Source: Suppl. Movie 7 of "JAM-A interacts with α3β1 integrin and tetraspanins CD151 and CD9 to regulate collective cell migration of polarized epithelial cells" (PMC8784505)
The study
The authors grow MDCKII cells (polarized dog kidney epithelial cells) and test what the cell-cell adhesion receptor JAM-A does when cells migrate singly or as a connected sheet. JAM-A can be depleted with a doxycycline-inducible shRNA.

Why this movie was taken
It is the control (no doxycycline, shRNA not induced), to be compared with a JAM-A-depleted movie. Cells expressing LifeAct-mCherry (red) and LifeAct-EGFP (green), both labelling F-actin, were mixed 1:5 and grown to confluency on collagen-I. A silicone stamp was then removed, leaving a cell-free area beside the sheet; filming began 6 h later. Left panel: confocal fluorescence movie. Right panel: binary (white on black) segmentation of one red cell, used to measure its outline changes, velocity and directionality. Z-stacks were taken every 3 min for 10 h with a 63x objective. No scale bar or clock is visible in the frames supplied; the file may contain repeated frames.

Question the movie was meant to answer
How does one control cell inside a cell collective change its position and outline over time?

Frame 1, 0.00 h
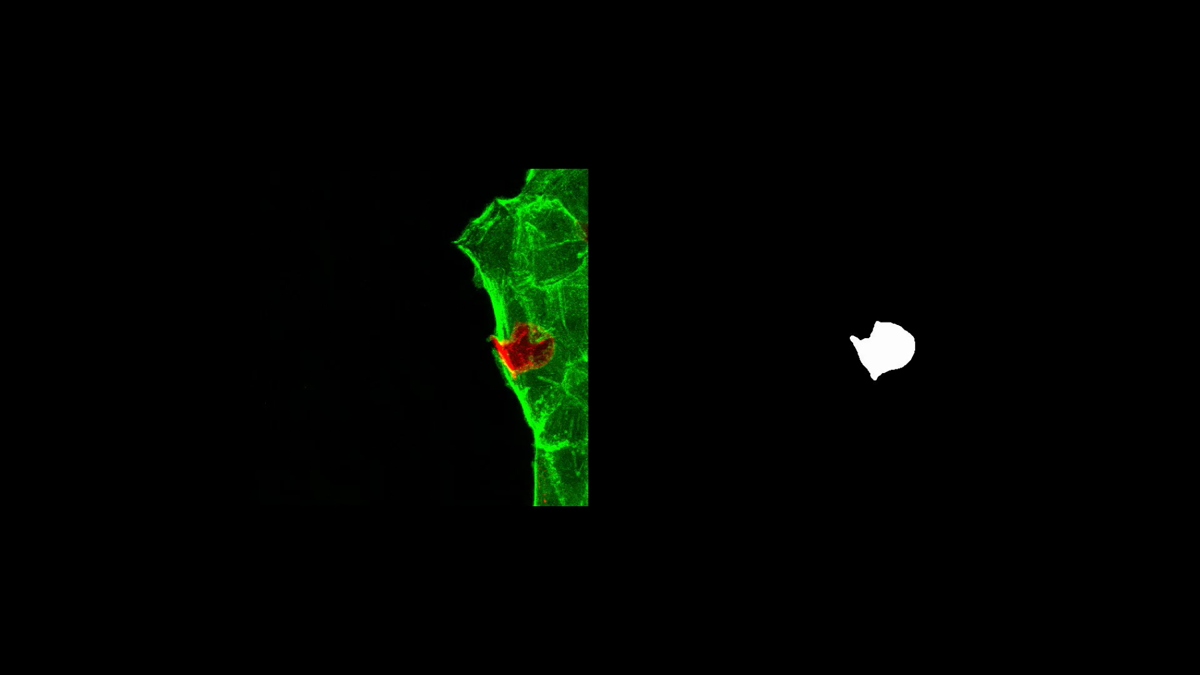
Six hours after losing its neighbours on one side, this MDCKII sheet is a connected epithelium beginning to move onto empty collagen. In such epithelia, border cells push Rac- and Arp2/3-driven lamellipodia outward and grip collagen through integrins, while myosin II contracts actin bundles. Cadherin junctions pass that tension between cells, so the sheet advances as a unit. JAM-A, near the tight junctions, is the receptor under test; here its shRNA is not induced, so this movie sets the baseline for how steadily one cell moves and reshapes when its contacts are intact.

LifeAct shows thick F-actin bundles running along much of the free edge and seeming to continue from cell to cell, which suggests a contractile cable under tension. One neighbour juts out to a sharp corner, possibly an early leader cell, and the cells behind it carry stress fibres and actin-rich borders. The tracked LifeAct-mCherry cell has only a partial place at the border. Its F-actin is densest along its gap-facing side, where a short pointed protrusion reaches the free edge, but a thin strip of an EGFP neighbour's F-actin already runs outside the rest of that side. Its rear is rounded against its neighbours, as the segmented outline confirms. That asymmetry suggests front-rear polarity toward the gap, but a single frame cannot show movement.

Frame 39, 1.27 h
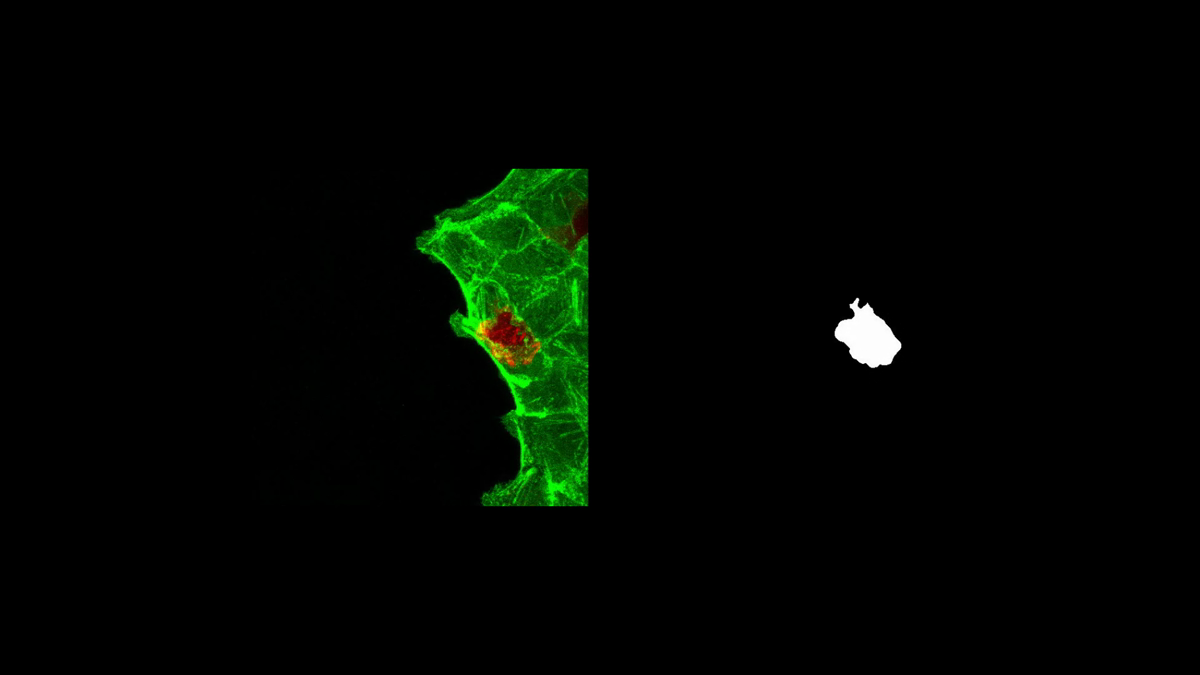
The sheet is now advancing onto the collagen, and the tracked cell moves with it while losing its last hold on the edge. Its pointed protrusion retracts within about half an hour, and by then the F-actin strip of its EGFP neighbours covers its whole gap-facing side. The dense LifeAct-mCherry bundle there, and a few short parallel bundles that sharpen in the body, fade only later, from about 0.9 h, as would follow if the cell no longer carried edge tension. By 1.27 h the cable and a small neighbouring lamellipodium lie in front of it, so the polarity suggested at the start was brief.

The cell drifts only about a third of its width, fastest at the end, toward the gap and obliquely along the margin. Its outline changes from rounded to elongated, with ragged projections along the sheet. Mixed LifeAct signals around it suggest that neighbours overlap it, and the projections may be cryptic lamellipodia beneath them.

Meanwhile the cornered neighbour spreads a ruffled lamellipodium and advances farther, and another lamellipodium appears at the other end of the margin. The concave cable between them fits tension linking the leading sites, probably through junctions that also help carry the tracked cell.

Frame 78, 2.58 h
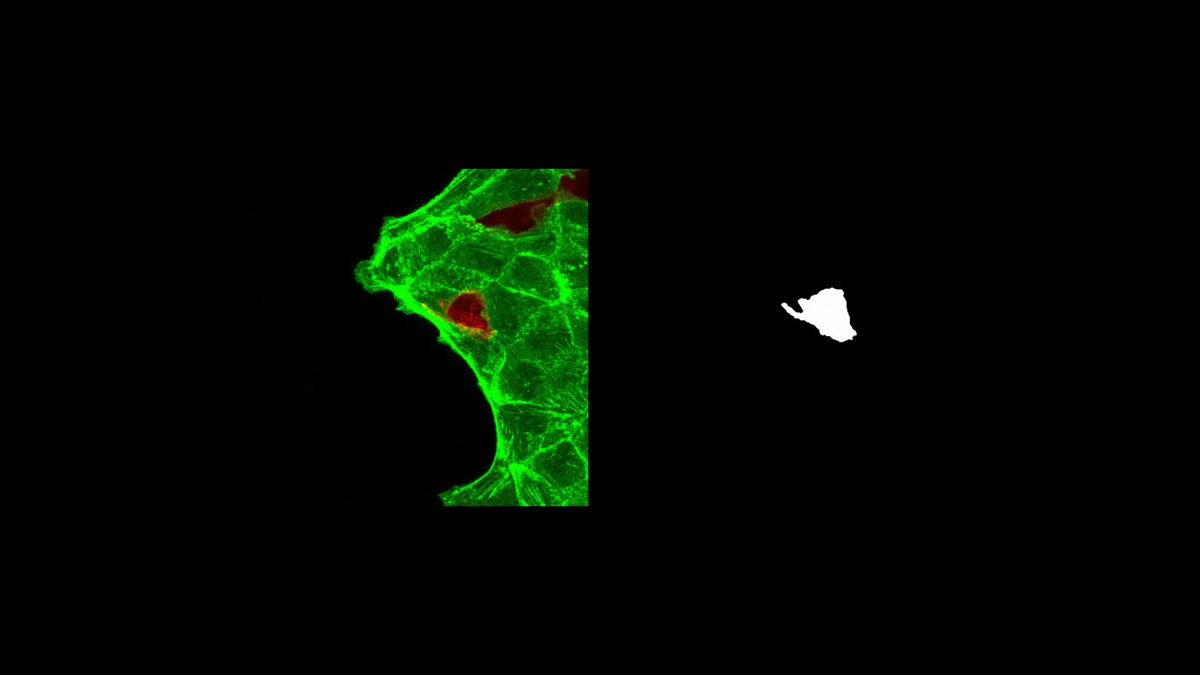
The tracked cell has repolarized: it now points obliquely along the margin, toward the advancing leader. Its earlier ragged projections are gone by 1.47 h, and a process grows leaderward beside the cable by 1.71 h. This persists but thins, its mixed-signal tip close to the cable; it may be a cryptic protrusion, or membrane squeezed between neighbours. The opposite end narrows into a tail from about 2.1 h, holds its tip in place until about 2.4 h and then shortens, leaving a compact body at 2.58 h, consistent with myosin-driven rear retraction.

The cell moves nearly one cell width in a fairly steady direction, slowing around 2 h and then speeding up. The leader, with its ruffling lamellipodium, and a second, deeper LifeAct-mCherry cell also move gapward, so much of this displacement is probably collective. EGFP neighbours keep the tracked cell behind the margin. The small lamellipodium in front of it is lost as the cable thickens near the leader, which fits edge contractility suppressing local protrusion.

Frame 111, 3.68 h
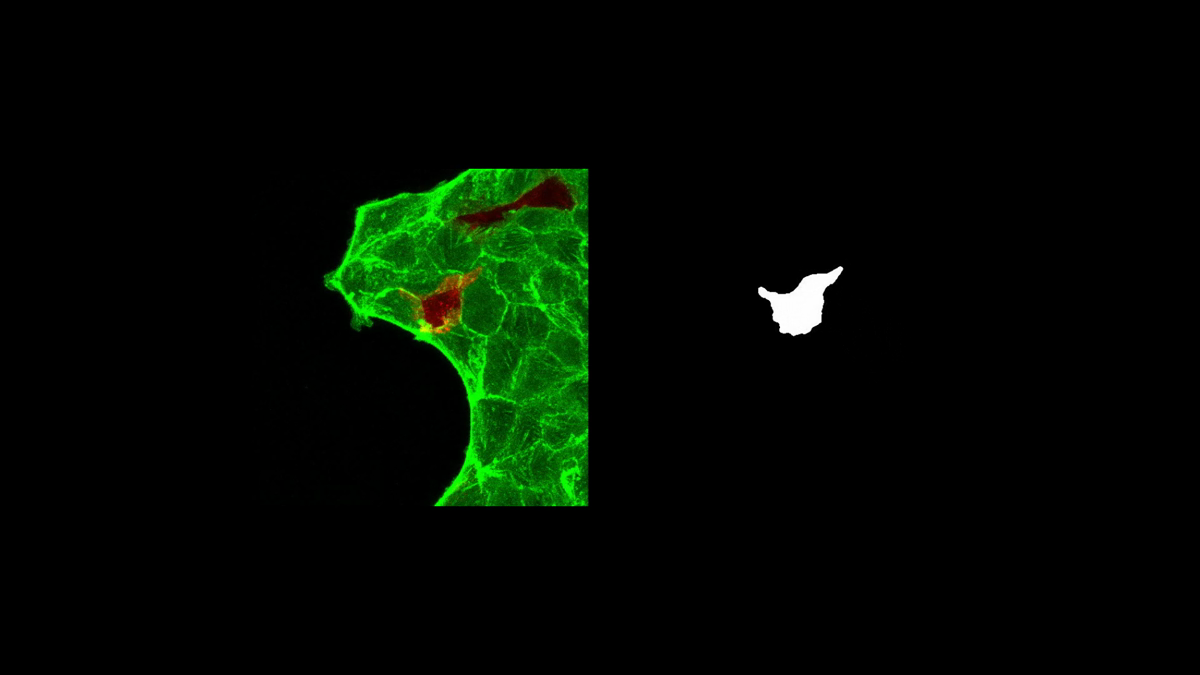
The sheet keeps carrying the tracked cell gapward even as the cell loses its single front, so its protrusions and its displacement are largely uncoupled. It moves about half a cell width, roughly matching the leader's tip and the advancing concave cable, which strengthens the case for junction-coupled transport.

The leaderward process shortens as the body catches up and is gone by 3.48 h, so the polarity I described was transient. From 2.94 h a broad, ragged extension opens on the side away from the cable. Its mixed signal over neighbours' borders suggests a cryptic lamellipodium. It narrows by 3.31 h into a horn whose tip then stays nearly fixed while the body advances, so it probably becomes an anchored tail. The older tail retracts by 3.48 h, and a new process appears leaderward by 3.68 h.

Mixed F-actin now concentrates where the cell abuts the cable, probably at a shared contact. Beside the leader, a second border cell pushes out a corner, broadening the advancing front.

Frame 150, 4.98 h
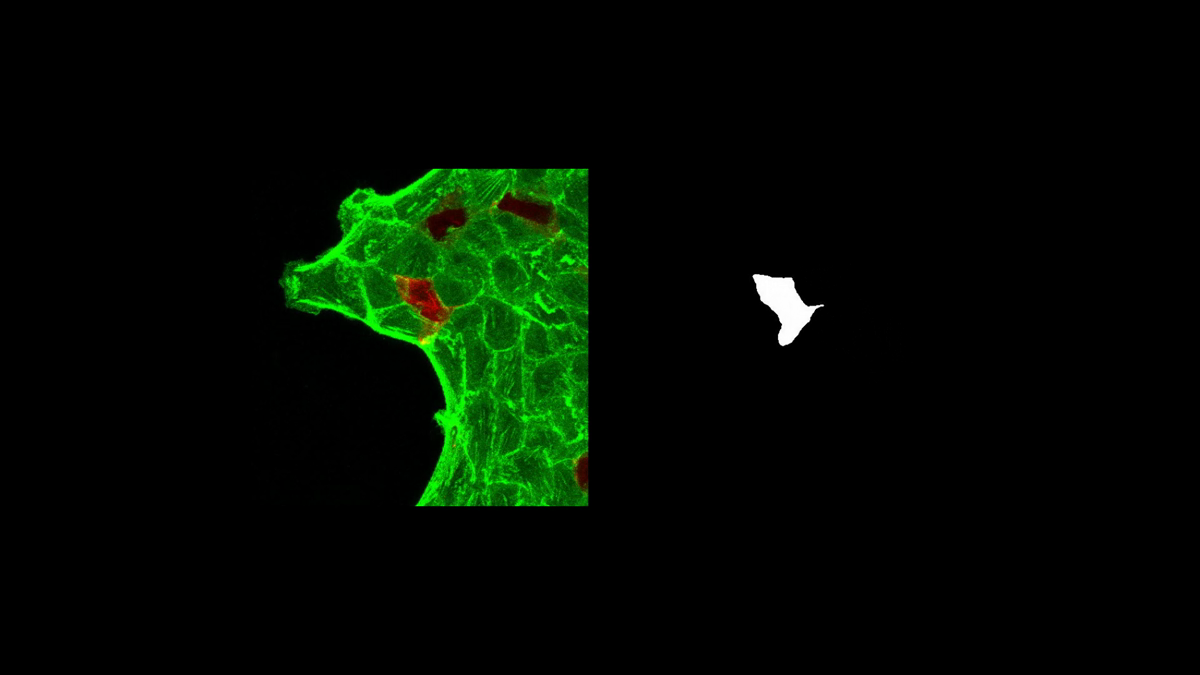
The tracked cell now stalls, spreads rearward and then repolarizes before moving gapward again. Its leaderward process is gone by 4.11 h. From about 3.75 h a broad extension with mixed signal opens over its trailing neighbour, possibly a cryptic lamellipodium pointing away from the gap, while the tip of the rear horn swells into an F-actin-rich knob that stays in place. Its centre shifts back by about a quarter of a cell width, partly through this rearward spreading. The leader keeps advancing, but the concave cable nearest the cell stands still until about 4.55 h, so the pause fits the cell being coupled to its local margin rather than to the distant leader.

By 4.55 h a broad, ragged front reopens toward the leader, and the centre advances by about half a width as the rearward extension is withdrawn. The horn thins to a thread and disappears by 4.98 h, supporting the anchored-tail reading, while a separate short spike forms lower on the rear, along a neighbour's border. The cable-side end stays near one bright contact, stretching the cell between the two.

The leader narrows into a cable-flanked finger with a ruffling tip, and its neighbour pushes out another lamellipodium. The concave cable then advances and sprouts a small ruffle. Behind the leader, two deeper LifeAct-mCherry cells, already distinct bodies when they came into view, stay joined by a thinning contact.

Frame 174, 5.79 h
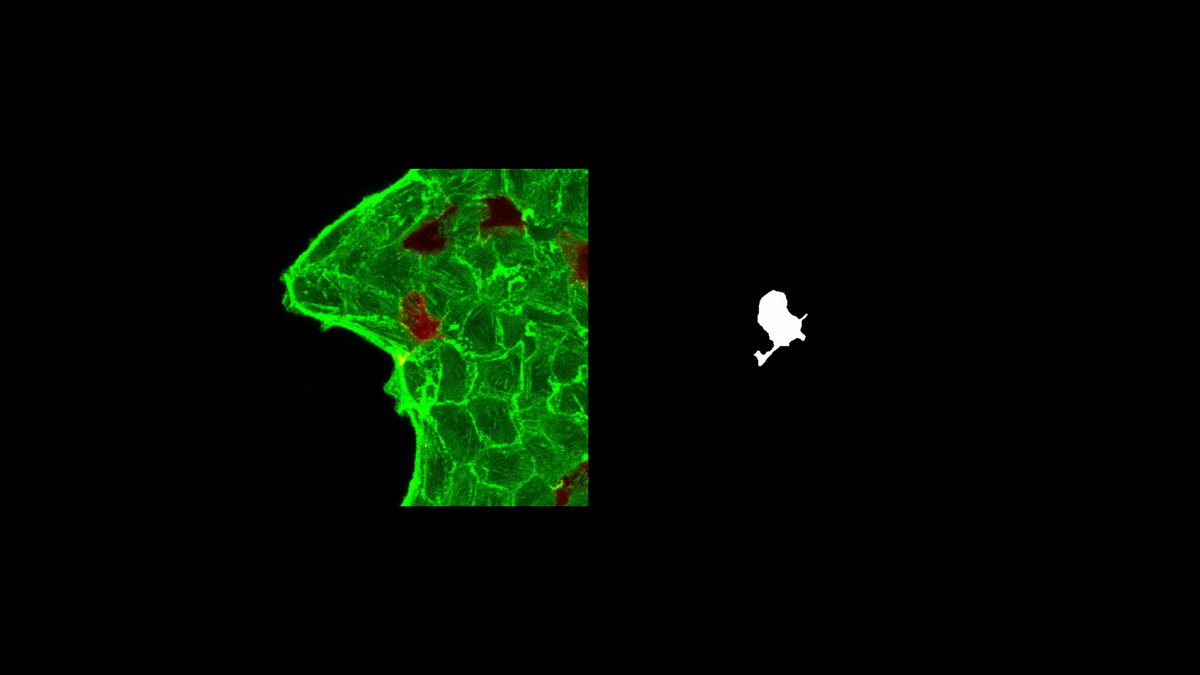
The sheet now fills in behind a stalled leader, and the tracked cell makes little gapward progress. The leader's tip holds its position and loses its ruffles while its neighbour's corner merges into one actin-lined margin by about 5.38 h, turning the finger into a wedge. The concave edge and both deeper LifeAct-mCherry cells continue gapward, and the thin contact between those two cells parts.

The tracked cell's leaderward front rounds off and withdraws. Mostly after 5.5 h, its centre shifts about a third of a width along the margin toward the cable. Its foot at the cable travels with the moving margin, but the connection thins to a tether by 5.38 h. A cadherin contact probably holds the foot while neighbours squeeze in, or it may be a membrane thread yet to retract. The body's shift toward the foot would fit some tension along the tether, but withdrawal of the opposite front could produce it too. The short rear spike persists on a neighbour's border.

A larger lamellipodium replaces the earlier ruffle beside the foot by 5.65 h. Stretched cells behind become more polygonal with fewer stress fibres, suggesting eased tension.

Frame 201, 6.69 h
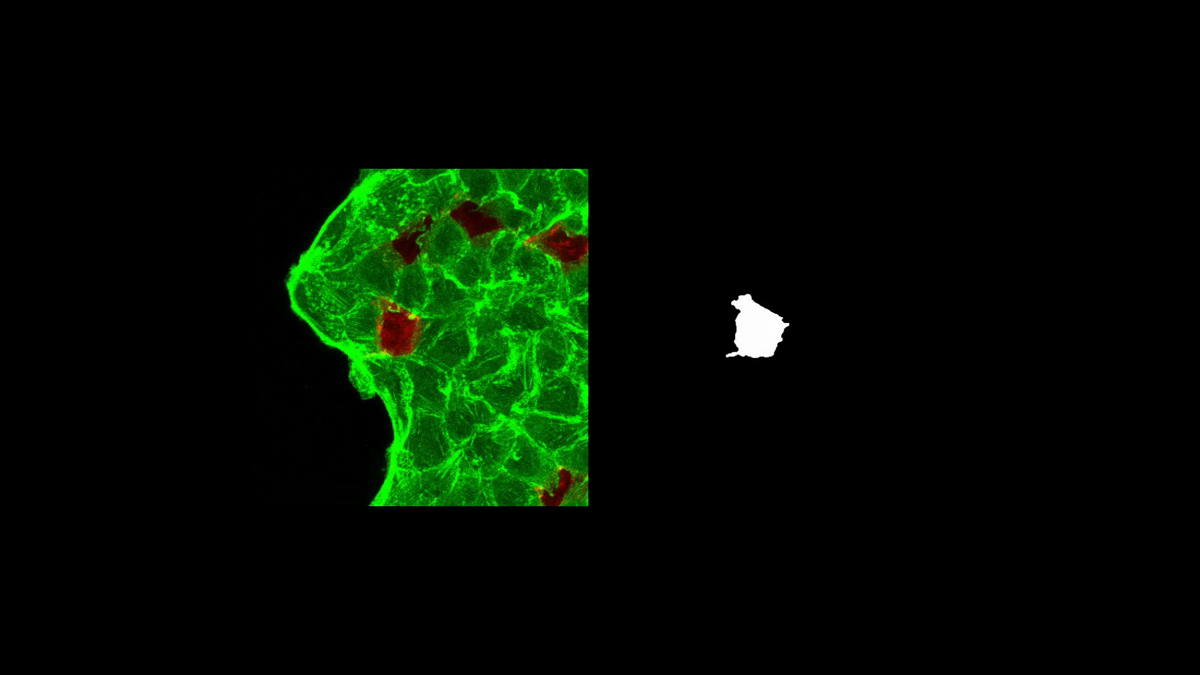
The sheet now moves past the stalled leader, and the tracked cell travels with it again. The leader's tip stays put while both flanks advance, blunting the wedge. The tracked cell covers nearly half its width gapward and obliquely toward the cable, fastest after 6.39 h. The deeper LifeAct-mCherry cells shift similarly, so most of this is probably collective transport.

The thin tether shortens as the body nears the cable and leaves the outline by 6.39 h, though faint mixed signal lingers at its old contact. The cell then briefly extends a leaderward corner with bright mixed F-actin, and a short process returns to the cable by 6.56 h. This suggests contacts being remade rather than one fixed foot. The body broadens into a blocky polygon, perhaps as neighbours make room.

The lamellipodium beside the foot collapses by 6.09 h, another forms farther along the margin, and one reappears near the cell at 6.69 h. Thick actin bundles return in cells behind, so the eased tension I suggested was probably temporary, unless the imaged plane shifted.

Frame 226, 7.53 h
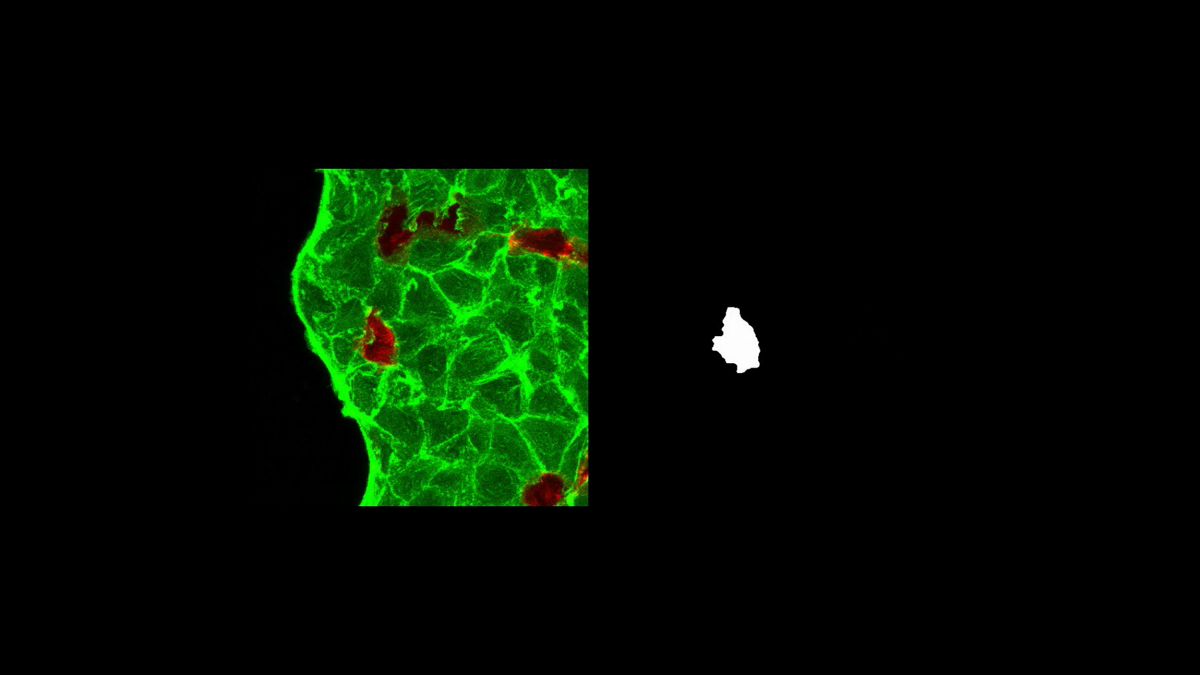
The sheet is straightening its front, and the tracked cell rides forward steadily while reshaping. Both flanks beside the old leader advance while its tip stays put or slips back slightly, turning the wedge into a gentle bulge lined by a nearly continuous actin cable. A tensed cable would do this, restraining convex stretches and pulling concave ones forward. The lamellipodium near the foot enlarges at 6.82 h, then is flattened into that cable by about 7.26 h.

The tracked cell covers nearly half its width, gapward and now obliquely away from the leader, so that leader is not steering it. Its process to the cable lengthens until 7.09 h and leaves by 7.26 h without a visible break in speed, so the tether is not needed for transport. A ragged gapward lobe follows at 7.39 h, possibly a cryptic lamellipodium, and the body narrows.

Neighbours lose many stress fibres for sharper cortical borders, suggesting tension shifting to junctions. One beside it becomes an actin-rich ring, perhaps rounding or exposing its apical surface.

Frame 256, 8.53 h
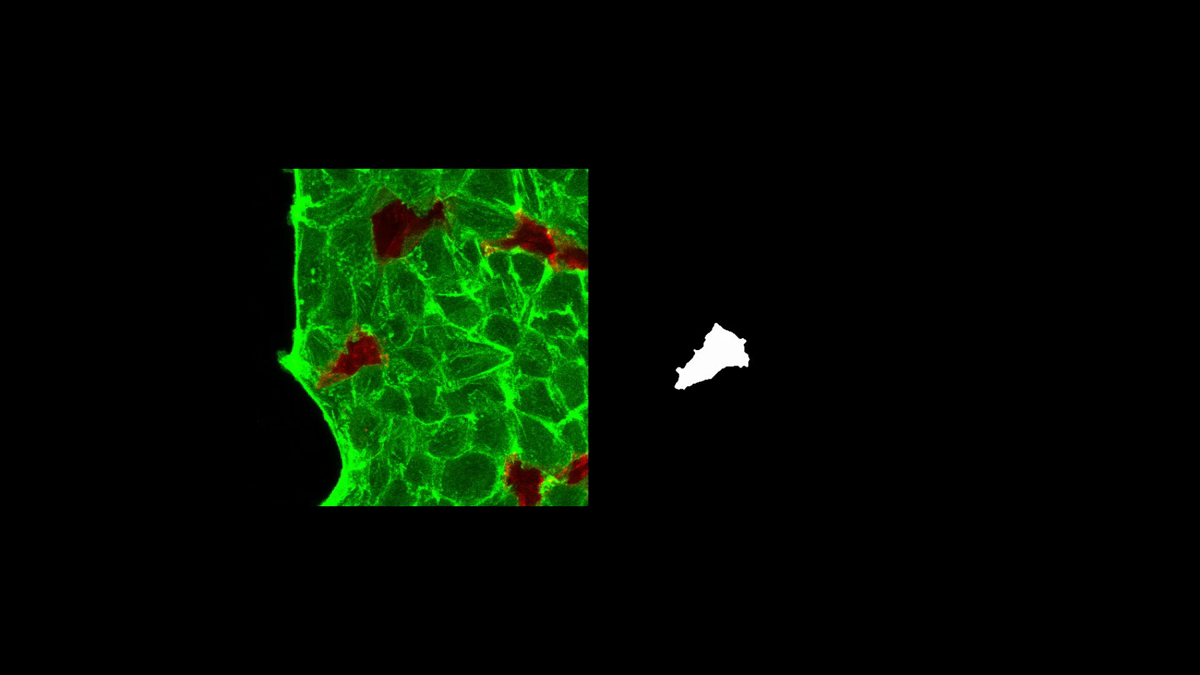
The sheet gives up its single bulge and builds a new leading site, and the tracked cell repolarizes toward it. Small ruffles on the flank near the cell grow by 8.03 h into a ruffled, actin-rich corner that moves out about one cell width. The old leader stays put while its far flank catches up. The cable's restraint on protrusion was therefore only temporary; perhaps local Rac activity overcame contractility there. In other MDCK sheets the pull of follower cells helps decide where a leader emerges (PMC6110746), but traction is not imaged here.

The tracked cell stays compact until about 7.86 h, shifting only slightly, mostly along the margin toward the new site. It then pushes out a gapward lobe that lengthens by 8.53 h into a broad process ending near the cable beside the new leader. Its mixed signal again suggests a cryptic lamellipodium. The body follows, moving over half a width in all, so protrusion and displacement align here.

The LifeAct-mCherry cell deep on the new leader's side also moves gapward, while the pair behind the old leader advances less, so collective flow is probably local. That pair, in contact again, looks fragmented and then continuous only because EGFP neighbours overlie it; the LifeAct-mCherry signal alone shows two adjoining cells throughout.

